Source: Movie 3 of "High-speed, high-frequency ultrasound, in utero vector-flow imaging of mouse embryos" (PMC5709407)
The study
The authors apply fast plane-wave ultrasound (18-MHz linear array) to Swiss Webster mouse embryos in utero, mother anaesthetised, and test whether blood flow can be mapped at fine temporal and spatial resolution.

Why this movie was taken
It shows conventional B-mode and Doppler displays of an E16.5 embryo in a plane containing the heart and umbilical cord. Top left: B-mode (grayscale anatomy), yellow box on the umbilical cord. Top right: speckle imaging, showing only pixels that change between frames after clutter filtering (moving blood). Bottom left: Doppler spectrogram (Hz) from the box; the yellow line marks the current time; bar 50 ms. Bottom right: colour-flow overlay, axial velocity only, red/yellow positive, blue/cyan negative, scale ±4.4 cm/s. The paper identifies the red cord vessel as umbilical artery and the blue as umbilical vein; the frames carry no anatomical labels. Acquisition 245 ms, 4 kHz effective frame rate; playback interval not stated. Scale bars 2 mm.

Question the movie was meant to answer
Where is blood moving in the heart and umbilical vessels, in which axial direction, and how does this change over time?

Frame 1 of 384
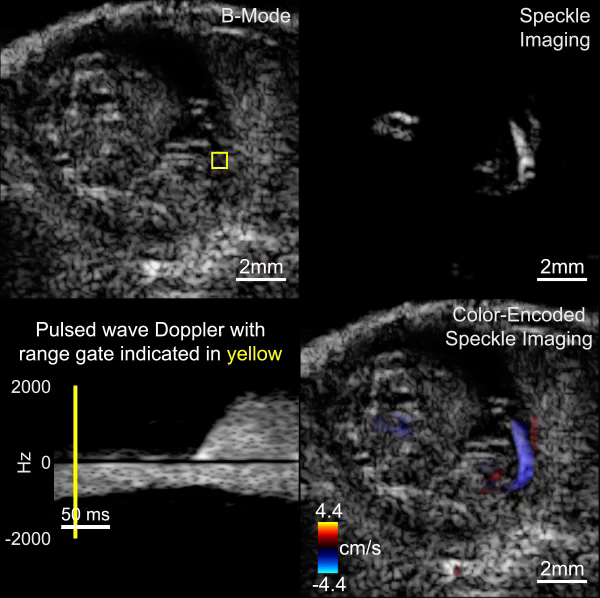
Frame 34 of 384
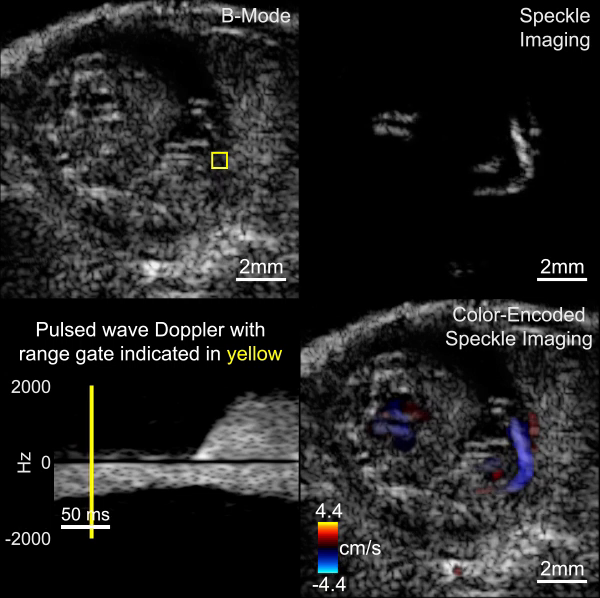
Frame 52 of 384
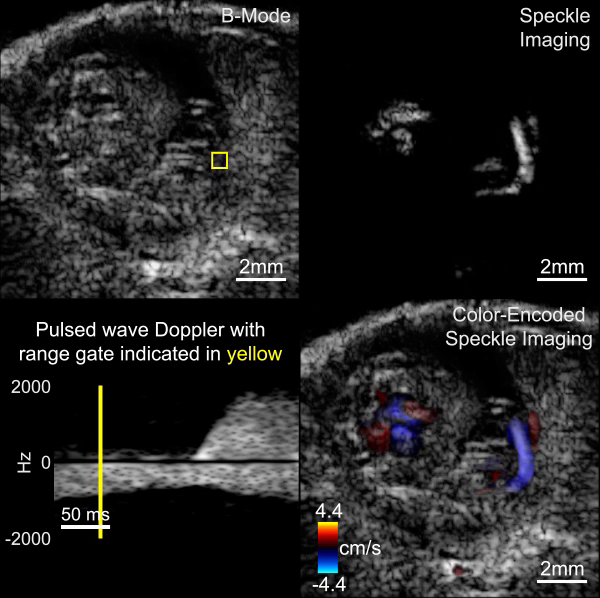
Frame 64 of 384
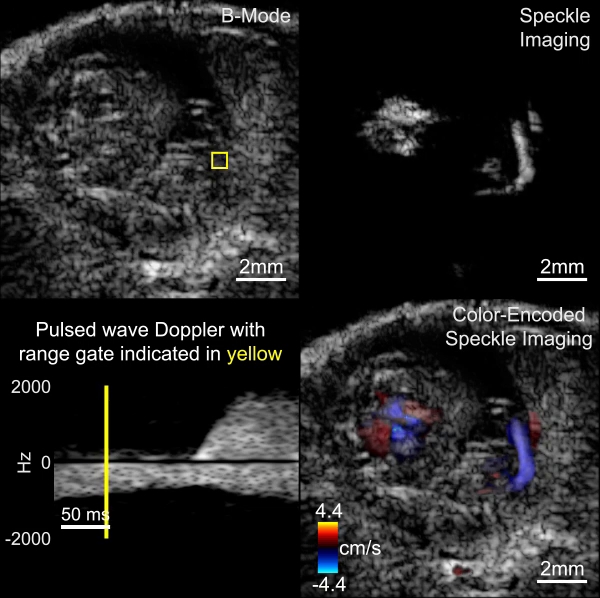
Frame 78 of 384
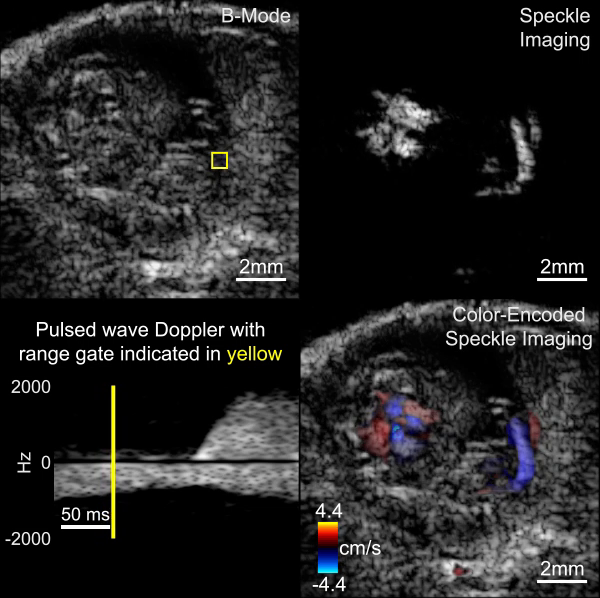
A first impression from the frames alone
Umbilical venous return fluctuates within the beat and is slowest just as the arterial pulse arrives. The negative edge of the trace eases from about -900 Hz to about -600 Hz near the arterial foot, then deepens during systole to about -850 to -900 Hz. Umbilical venous flow is often treated as steady. The recovery begins about 10-20 ms after the arterial foot and about 40 ms after the heart's flow pattern switches. Atrial relaxation during ventricular systole could be drawing blood in, with the easing being a delayed back-pressure from atrial contraction. The artery squeezing the vein, or delayed placental outflow, could give the same shape. The minimum falls about 60 ms after cardiac inflow peaks, which is late for a simple atrial back-pressure wave. Less than one beat was recorded, so repetition is unproven.

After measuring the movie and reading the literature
Cord vein flow is slowest near arterial pulse
In two ultrasound recordings of unborn mice, the along-beam speed of blood in the umbilical vein fell between arterial pulses and turned upward at about the time the next pulse reached the cord; why it does so is not known.

The cause could not be tested: each recording holds one dip and there are no simultaneous gates upstream and downstream. What follows is a timing observation in 2 of 2 acquisitions.

The umbilical vein returns blood from placenta to fetus and is often drawn as steady. In Movie 3 the venous edge of the cord spectrogram eases from about 900 Hz to 610-660 Hz, then deepens to about 1000 Hz. The arterial foot is at 141 ms and the venous turn at 153 ms, a lag of 11 ms (4-21). Colour in the same data turns at 144 ms, with 8 of 12 rows along the vein reaching their minimum at 132-149 ms. In-plane movement was at most 0.3 px, and no arterial flow was detectable during the decline.

The independent acquisition agrees. In Movie 1 the vein signal falls from 97 to 53, turning at 191 ms as the artery appears at 189 ms, and recovers to about 100.

Several measurements pull the other way. Angle-corrected troughs are shallower, perhaps 10-20%, and come early: 100 ms in Movie 4 and about 170 ms in Movie 2, 20-40 ms before the foot. The neck of the Movie 1 vein does not clearly recover until about 398 ms. The 'third' is therefore an axial figure only, and filtering (34 ms filter, 16 ms window) limits timing.

On cause, squeezing by the artery cannot begin a decline that precedes arterial flow, though coupling might aid the rebound. Atrial back-pressure has partial support: Movie 1 steps down just after the presumed atrial spike at 93 ms, and Movie 2 declines only afterwards. Yet Movie 1 colour was already falling, and its minimum comes nearly 100 ms later. Run-down of placental drainage between pulses fits both recordings with R2 0.91, but the time constants, 37 and 274 ms, are not identified, and the near-zero delay is awkward for a path through the placenta. I rate it most likely at only 40%.

The source plots the trace in Fig 5c and describes undulating flow and very mild pulsatility, yet calls the vein steady in Fig 6. Beat-by-beat venous oscillation of about 9% is known in early human pregnancy and has been modelled as transmitted arterial pulsation. What remains new is the trough's timing in mouse, and unread older mouse papers may already hold it.

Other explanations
1. Atrial back-pressure and systolic suction as sole cause (about 20%; as a contributor about 55%). FOR: Movie 1 vein steps down from 84 (75-93 ms) to 64 (110-125 ms) just after the paper's presumed atrial spike at 93 ms; Movie 2's angle-corrected speed does not decline until about 120 ms, after the spike; Movie 3 recovery follows the heart's switch by about 40 ms. AGAINST: Movie 1 colour is already falling before the spike (96 to 84), conflicting with Movie 2; the colour minimum is 95-100 ms after the spike, with a further fall (64 to 53) just before the foot.
2. Artery-vein mechanical coupling in the cord (about 20%). FOR: near-zero lag; a human cord model predicts coupling. AGAINST: slowing begins with no detectable arterial flow, so squeezing cannot start it; no sustained widening before the foot. Vein width after the foot is untestable because the artery enters the window.
3. Artefact of movement, beam angle or filtering (about 12%). FOR: free-hand probe, high-pass filter near 400 Hz, shallower and earlier angle-corrected troughs, no recovery at the Movie 1 neck, visible vein area collapsing at 310-390 ms. AGAINST: at most 0.3 px in-plane shift, edge above the filter cutoff, same phase in 2 of 2.
4. Other, such as maternal breathing (about 8%).

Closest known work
Nearest opened: PMC13607996 (passages), human cord model plus Doppler at 79-98 days. Same: venous velocity oscillates with the beat, attributed to arterial pulsation through cord and placenta with phase shifts. Differs: human; 0.75 on 8.72 cm/s (about 9%), against about 30% axial but perhaps 10-20% angle-corrected here, so greater depth is not established. PMC5709407 (source, opened): plots the trace, reports mild undulation, no phase. PMC4774852 (passages): goat vein 'flat and wavy', no phase. Left as new: only the measured timing of the trough against the arterial foot in E16.5 mouse, in 2 acquisitions. Source refs 27 and 28 could not be read and may already contain it.

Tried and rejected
First colour time axis (84 px per 50 ms) was wrong; corrected to 49 px, so times printed in a check are not used. Flat 835 Hz at 36-56 ms in a check is my crop limit; a check used instead. The Movie 3 model fit used those edges from 56 ms on, where some capping may remain. Wave delay along the vein: no usable order. Compartment model: no unique time constant or delay. Movie 1 at about 305-395 ms left out of that fit because visible vein area collapses. Vein neck and liver segment in Movie 1: too dim to time, and do not clearly show the recovery.

